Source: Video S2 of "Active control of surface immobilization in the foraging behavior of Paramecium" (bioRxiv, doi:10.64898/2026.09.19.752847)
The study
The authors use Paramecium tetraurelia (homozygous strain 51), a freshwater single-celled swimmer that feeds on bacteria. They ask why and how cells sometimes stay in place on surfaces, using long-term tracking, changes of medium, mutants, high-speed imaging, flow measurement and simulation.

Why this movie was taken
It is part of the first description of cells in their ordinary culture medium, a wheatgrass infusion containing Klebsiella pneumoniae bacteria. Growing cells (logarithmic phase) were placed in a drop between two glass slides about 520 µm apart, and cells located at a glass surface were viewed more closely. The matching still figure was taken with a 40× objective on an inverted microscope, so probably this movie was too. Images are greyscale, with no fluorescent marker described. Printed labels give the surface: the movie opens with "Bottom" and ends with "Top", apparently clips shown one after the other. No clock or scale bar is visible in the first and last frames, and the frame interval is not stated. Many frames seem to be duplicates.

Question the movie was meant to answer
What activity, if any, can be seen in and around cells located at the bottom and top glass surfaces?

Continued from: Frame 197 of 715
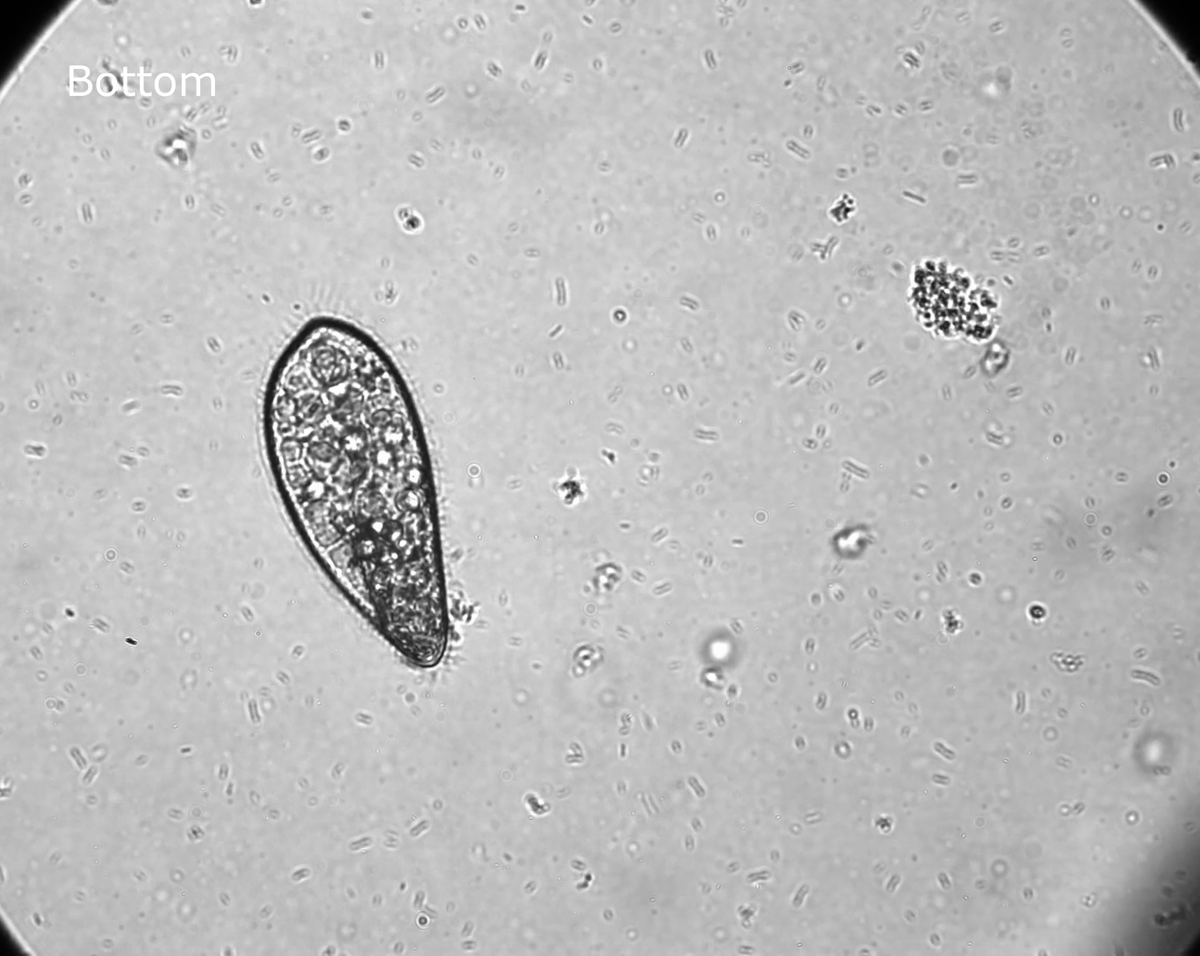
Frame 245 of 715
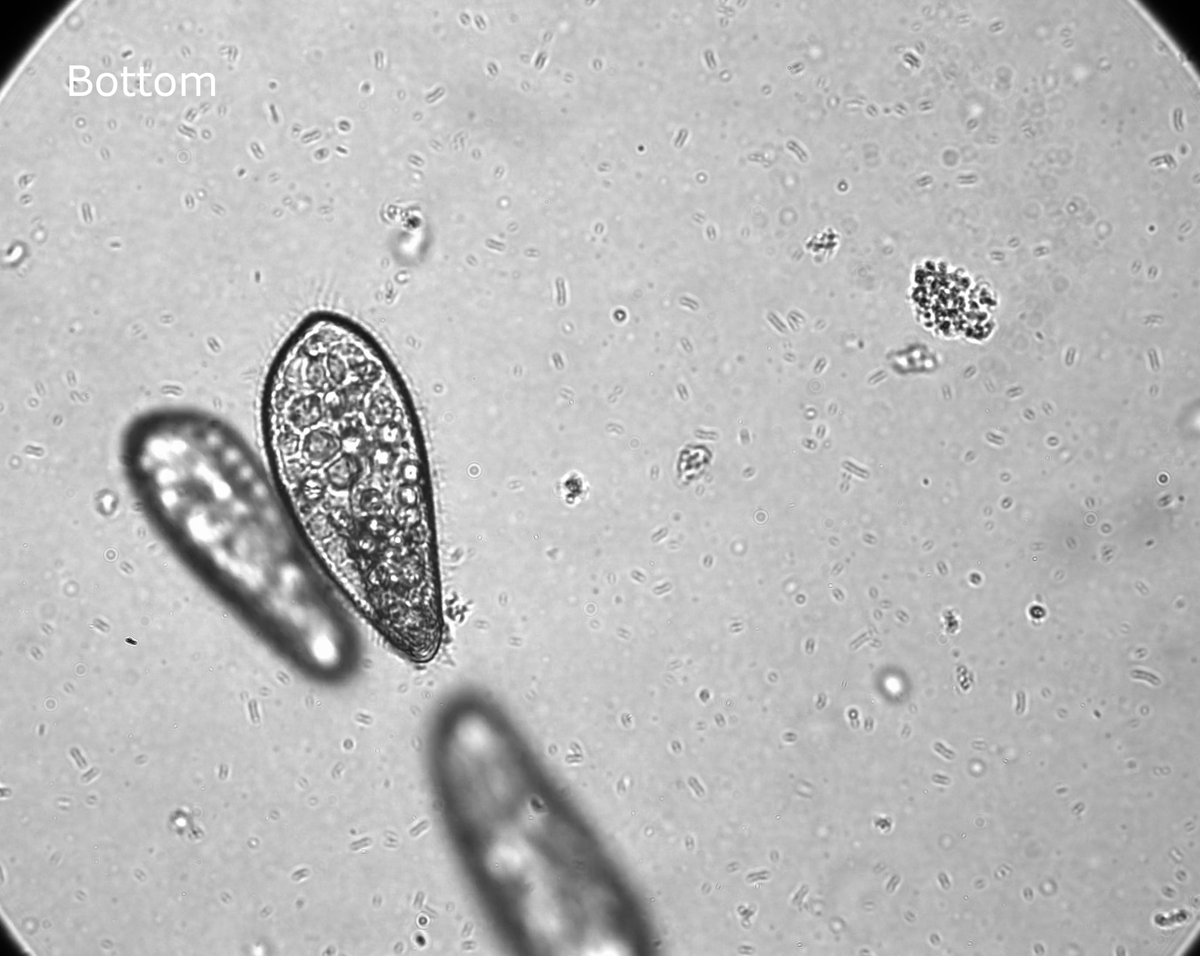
This solitary *Paramecium* holds station while pumping fluid, so neither a large clump nor crowding is needed for lingering. Its anterior, the small particle cluster beside it and its heading hardly change, though the cluster could still help hold it.

One defocused particle traces the current best: it approaches from ahead and to one side, speeds up along the flank, then passes beyond the posterior and slows there. That path fits body cilia still beating in the forward-swimming direction, with their thrust resisted at the glass. Other fragments converge from several body widths away, while rods and the large clump stay fixed. A sharply focused fragment drifts more slowly than the defocused particle did at similar range, as expected if wall drag slows fluid nearest the glass.

The vacuoles keep rearranging, consistent with continuing cyclosis. Two blurred cells appear abruptly, probably swimming above the glass, without visibly dislodging the resident. The current could widen its access to bacteria, but no ingestion is visible.

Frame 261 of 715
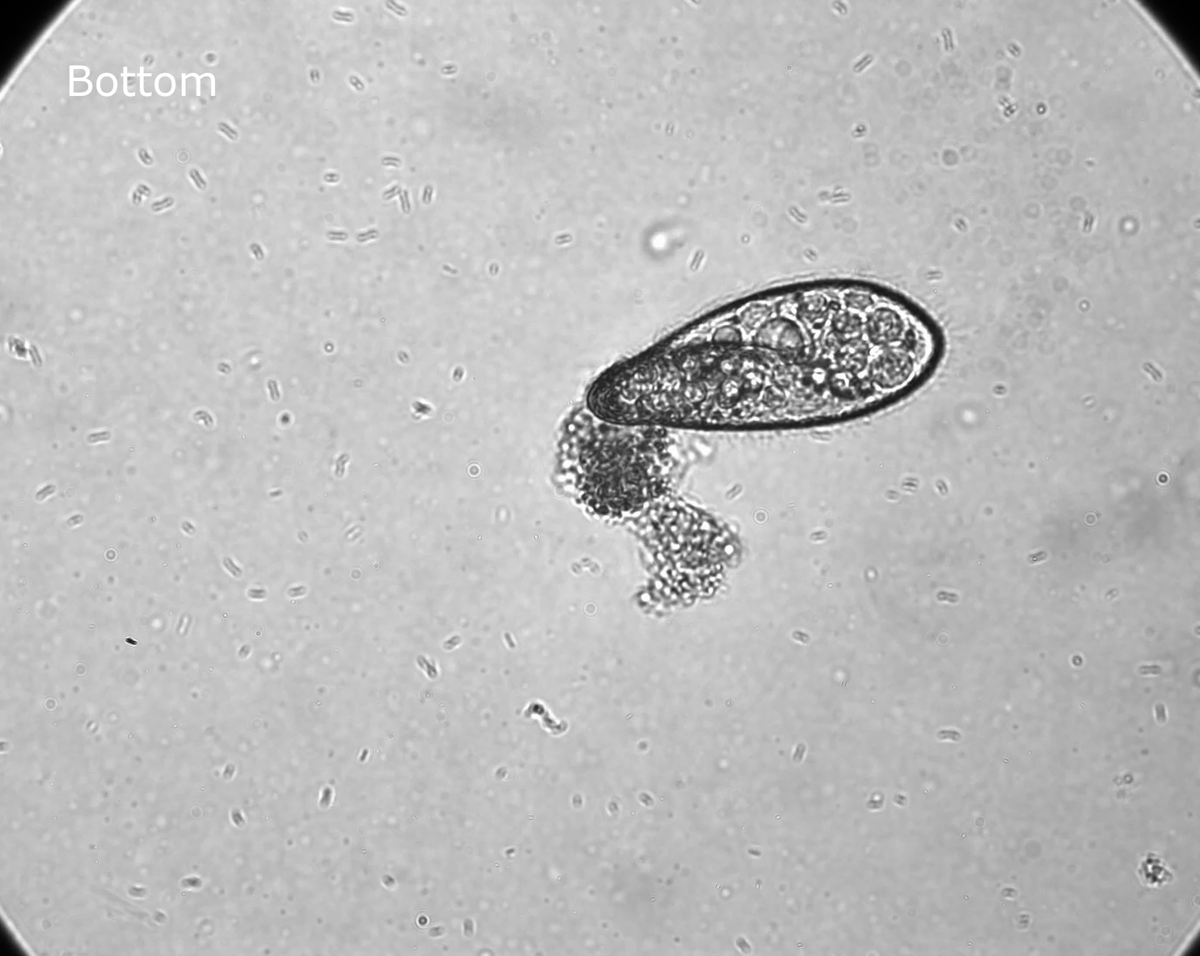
The solitary *Paramecium* keeps pumping while held in place, and its current outlasts its visitors. After the two blurred swimmers depart, a particle behind the posterior continues backward, while one abreast of the flank moves rearward and inward. Transient swimmer wakes therefore cannot easily explain the flow, although unseen cells could contribute. Two nearby fragments stay fixed, probably stuck to the glass, so the whole field is not drifting. Most posterior vacuoles keep their neighbours over this short stretch, so any cyclosis there is much slower than the ciliary flow outside.

The movie then cuts to a fifth bottom field, where another cell has its narrow, probably anterior end against a two-lobed granular clump, perhaps bacteria. The long fold running back from that end is probably the oral groove margin, and crowded vacuoles suggest earlier feeding. A larger, clear-looking vesicle near mid-cell could be a contractile vacuole, but only filling and emptying would distinguish it from a food vacuole. This cell's hold and flow remain untested.

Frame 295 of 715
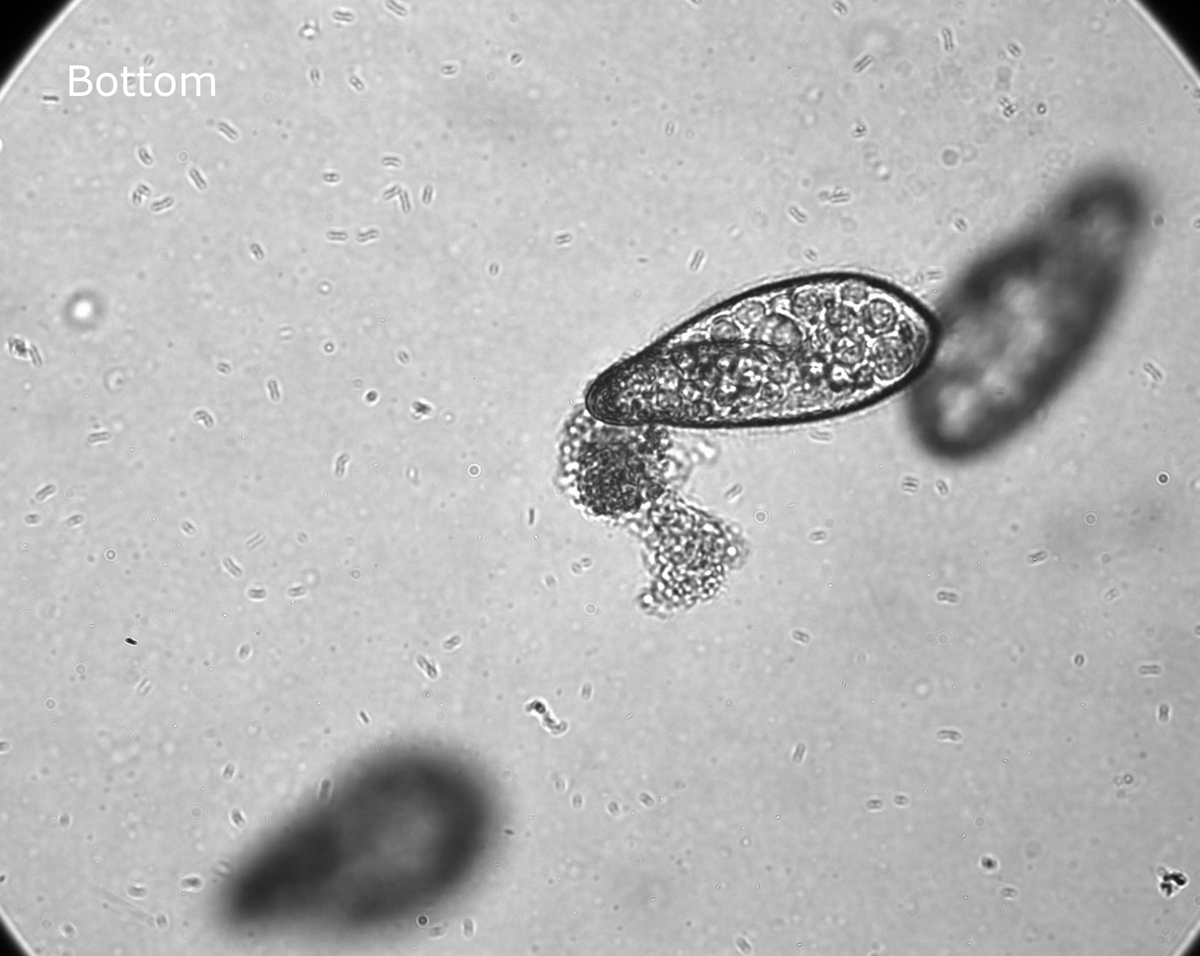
This cell also turns out to be held while its cilia pump, with its anterior staying at the clump and neither cell nor clump travelling. A small rod well ahead of them moves steadily toward the clump, faster near the end, while the rods around it stay fixed. A defocused particle beside the flank moves rearward, then outward, slowing as it leaves. This path diverges from the cell instead of hugging it to the posterior, suggesting a broader circulation around restrained cilia than a simple front-to-back stream. The rod's inflow begins before any swimmer appears, although swimmers may add to its late acceleration.

Two other cells then cross quickly. One comes in nearly in focus, overlaps the edge of the resident's posterior as it passes and blurs as it leaves, so it is probably rising off the glass. The resident's rear shifts only slightly, without detachment, although overlap in the image does not prove contact. The larger clear vesicle persists without a visible emptying, leaving its identity open; neighbouring vacuoles rearrange little.

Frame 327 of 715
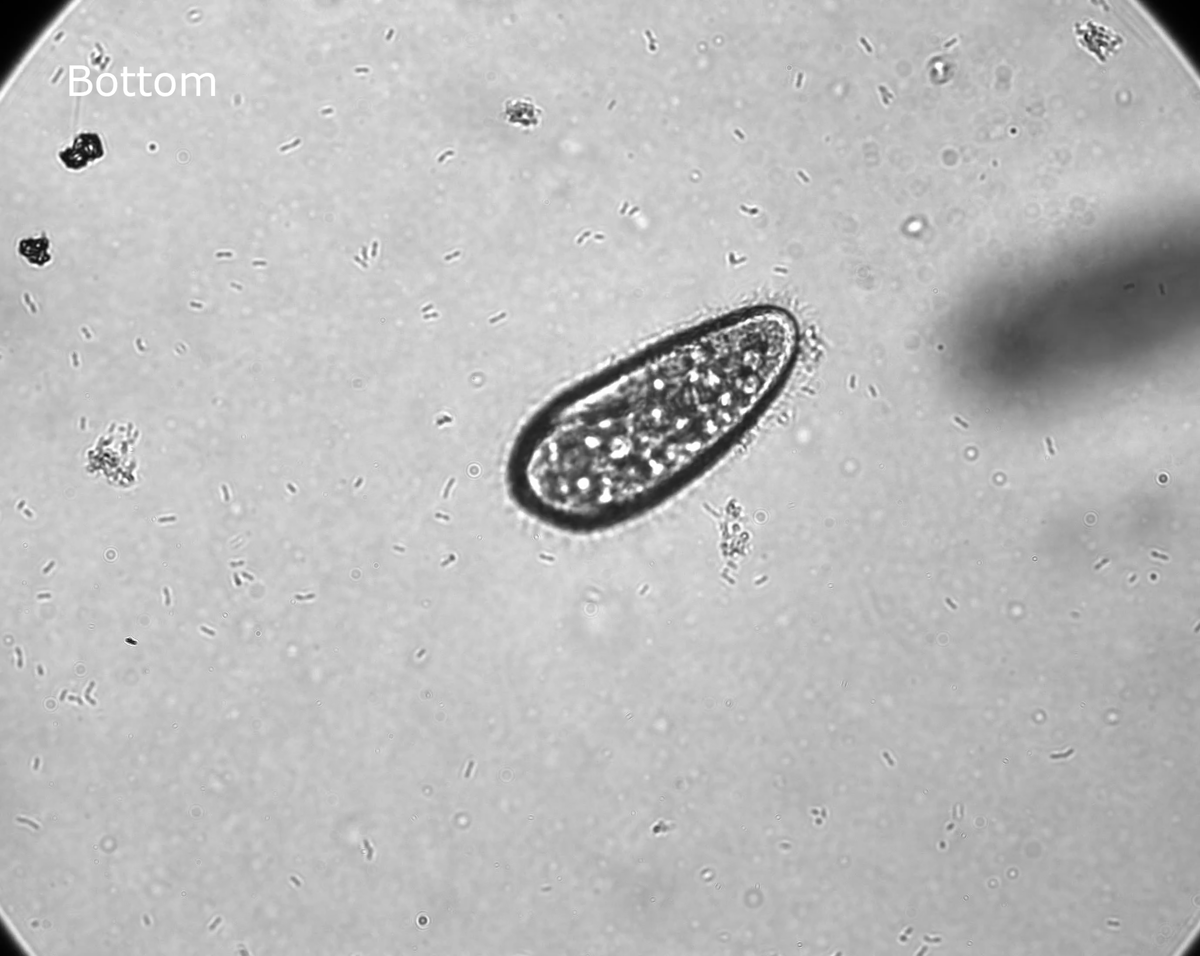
Resident cilia keep drawing fluid toward the clump after the visiting swimmers have gone. Two suspended particles ahead of the held cell move toward its anterior while the rods around them stay fixed, and each speeds up about threefold as it nears. Inflow that strengthens with proximity, with no swimmer in view for most of this stretch, makes the resident's own cilia the likely driver. Another particle appears just behind the posterior and moves away. The cell barely moves, and most vacuoles keep their places. The large clear vesicle still does not empty, which makes a pulsing contractile vacuole less likely, though this stretch may be too short to tell.

The movie then cuts to a sixth field at the bottom, again with a lone *Paramecium*. Particles gather at its narrow, probably anterior end, where cilia stand out clearly. No oral fold shows, so the groove may face away from the focal plane. Vacuoles look less distinct here, probably because focus lies nearer the glass. Holding and flow are not yet testable in this cell.

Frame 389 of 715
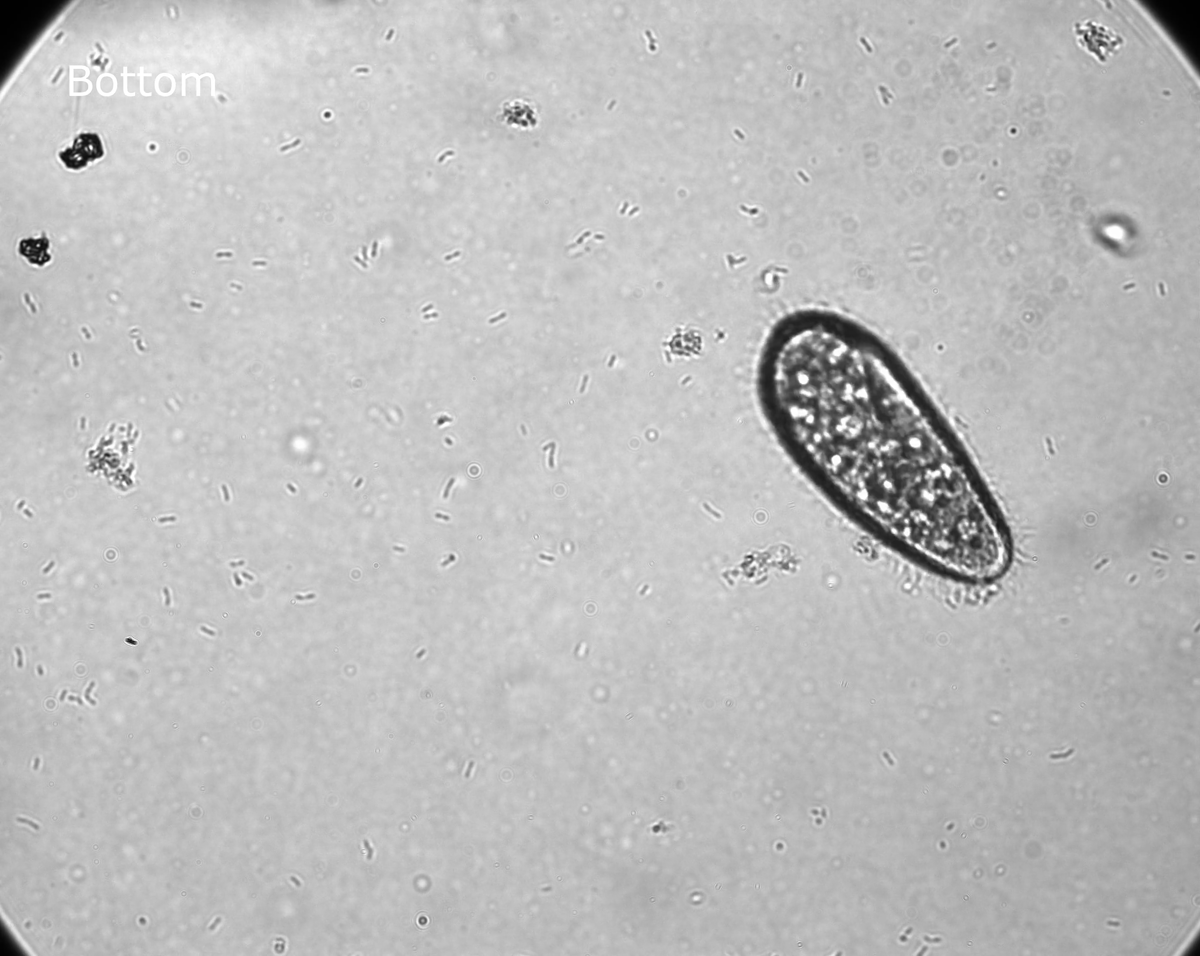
The lone *Paramecium* pumps while almost stationary, then releases into a curving, anterior-first glide along the glass. During the hold its anterior only creeps forward, yet a defocused particle approaches from ahead, races along the flank, and slows well behind the posterior. Cilia were therefore driving forward-type flow before departure. The hold yields gradually: the heading turns by several degrees, mostly by a swing of the posterior, before the cell starts to travel. A weakening hold could thus free it without cilia having to restart, although changed beating may also have contributed.

The glide brings the total turn to about 75°, but the vacuole pattern stays recognizable and the outline sharp. The cell is probably sliding with much the same face to the glass, unlike the rolling of free helical swimming. The particles at its anterior travel with it, so they are caught on the cell or trapped in its flow rather than fixed to the glass. A clump beside the flank swings about one end as the cell moves off, as if tethered and pulled by the current. No swimmer visibly triggers the release.

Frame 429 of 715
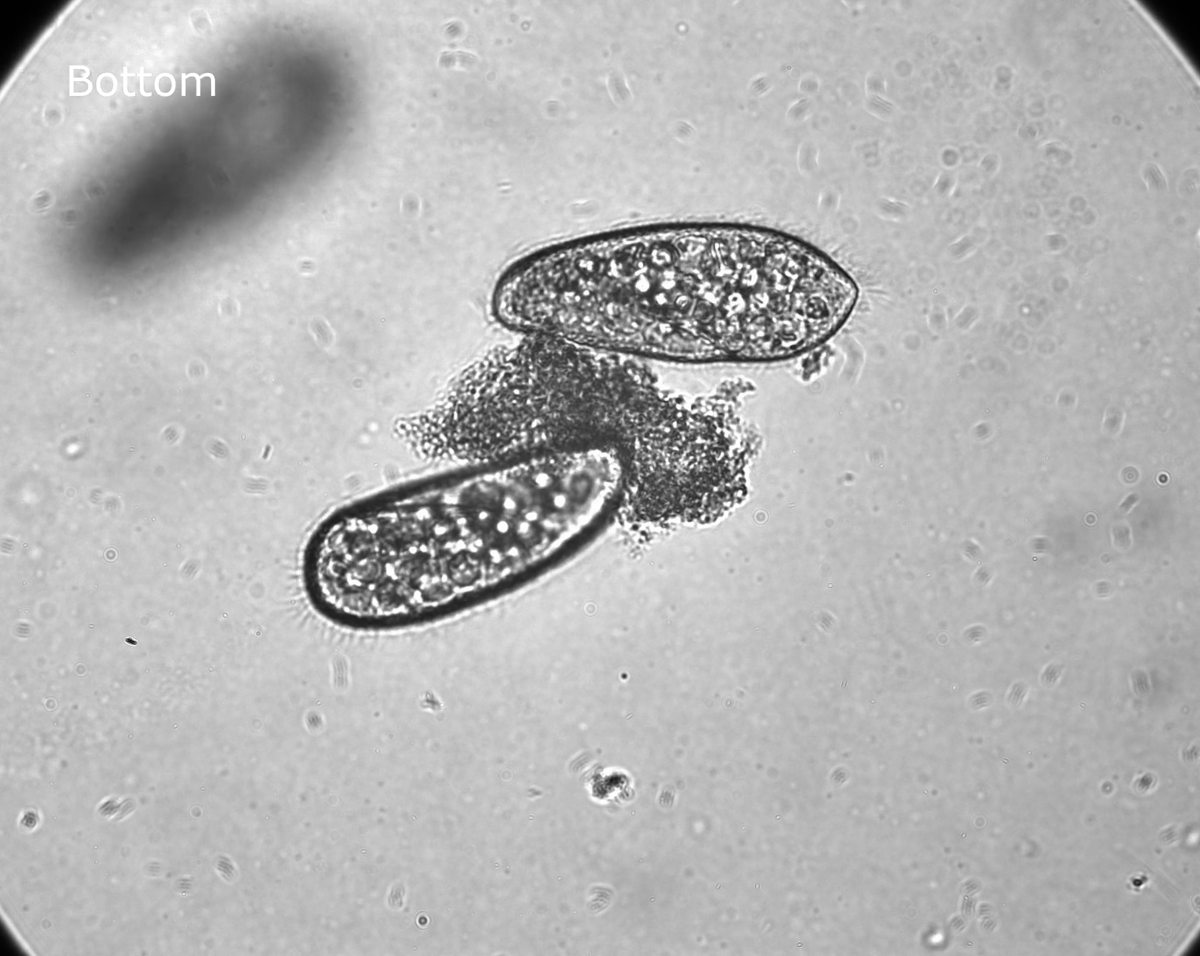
The movie cuts to a seventh bottom field, where two *Paramecium* hold at the same fixed granular mass, probably aggregated bacteria, each with its probable anterior against it. A tuft of longer cilia at the upper cell's tapered end marks that end as posterior.

The cells seem to share a hold without arresting their cilia. A loose fragment nears the upper cell's anterior and drops out of sight, and a similar one later lies by its posterior flank. If they are the same fragment, that is front-to-back transport. Another particle off the posterior moves outward, as discharge would.

The upper cell keeps station through most of the interval, then slips forward by less than a tenth of its length. Its vacuole pattern changes markedly at the same time, suggesting a slight roll, although cyclosis could contribute. The lower cell and the mass barely move, so the slip is probably the upper cell's own propulsion against an imperfect hold. A blurred swimmer is overhead by then, so its wake could have helped. No ingestion is visible.

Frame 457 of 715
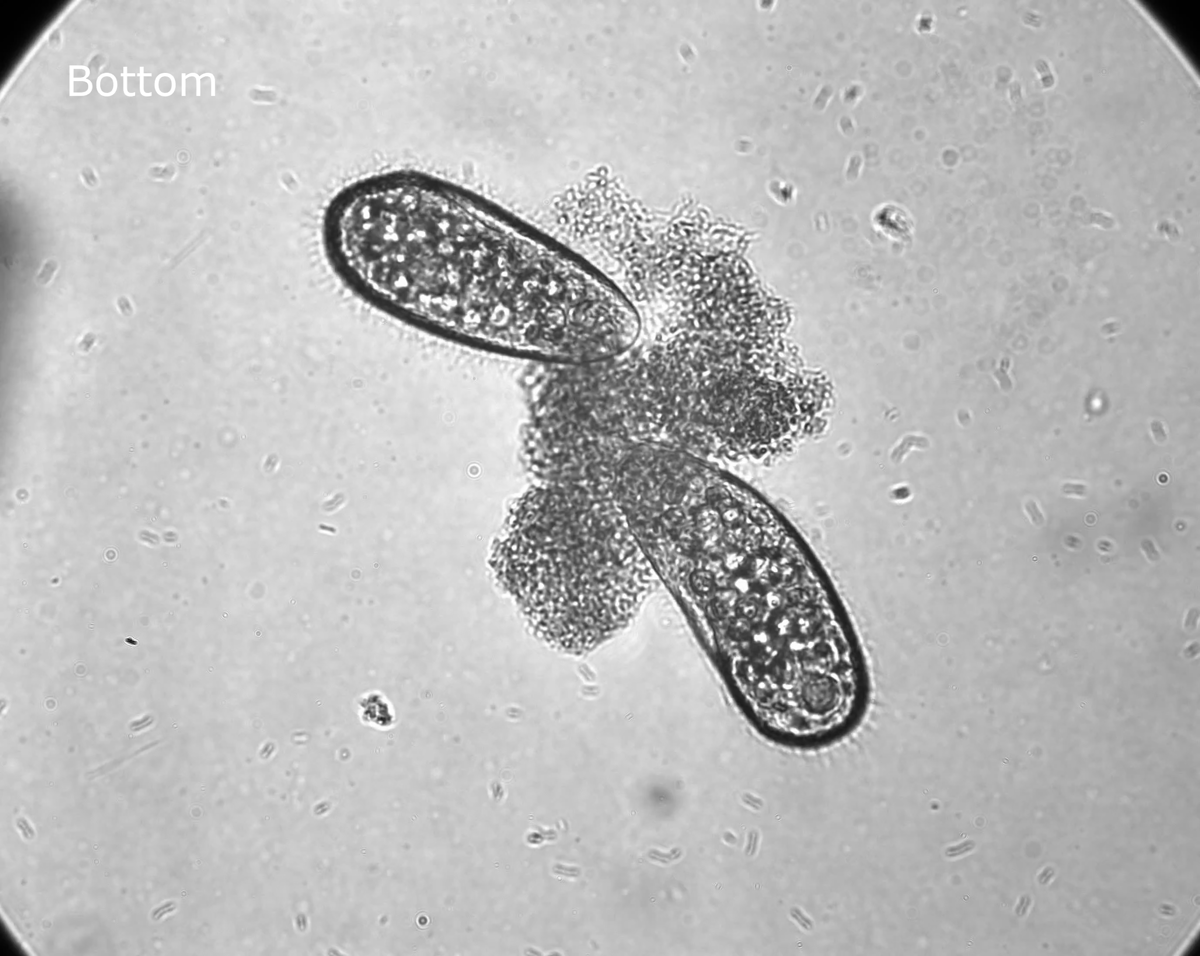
The upper *Paramecium* finishes its forward slip early, about a tenth of its length in all, then holds while its rear swings roughly 6° away from the mass. It keeps pumping against this imperfect hold, and its discharge is now traced clearly. The fragment beside its posterior flank is carried away behind the cell, quickly at first and then much more slowly about one body length out. This decay fits a ciliary current losing strength with distance and wall drag. The fragment keeps moving after the overhead swimmer leaves and before others pass, so their wakes cannot fully explain its motion.

The neighbour and the mass hardly move. The mass keeps its sharpness until the slip is over, so a slight roll remains a good explanation for the vacuole change during the slip; only afterwards do both cells and the mass change contrast together, which is refocusing.

The movie then cuts to an eighth bottom field, where two cells meet a larger mass, probably bacteria, with their narrow, probably anterior ends. One overlaps it, with grains visible through the cell's tip. That places mouths close to possible food, but holding, flow and feeding here remain untested.

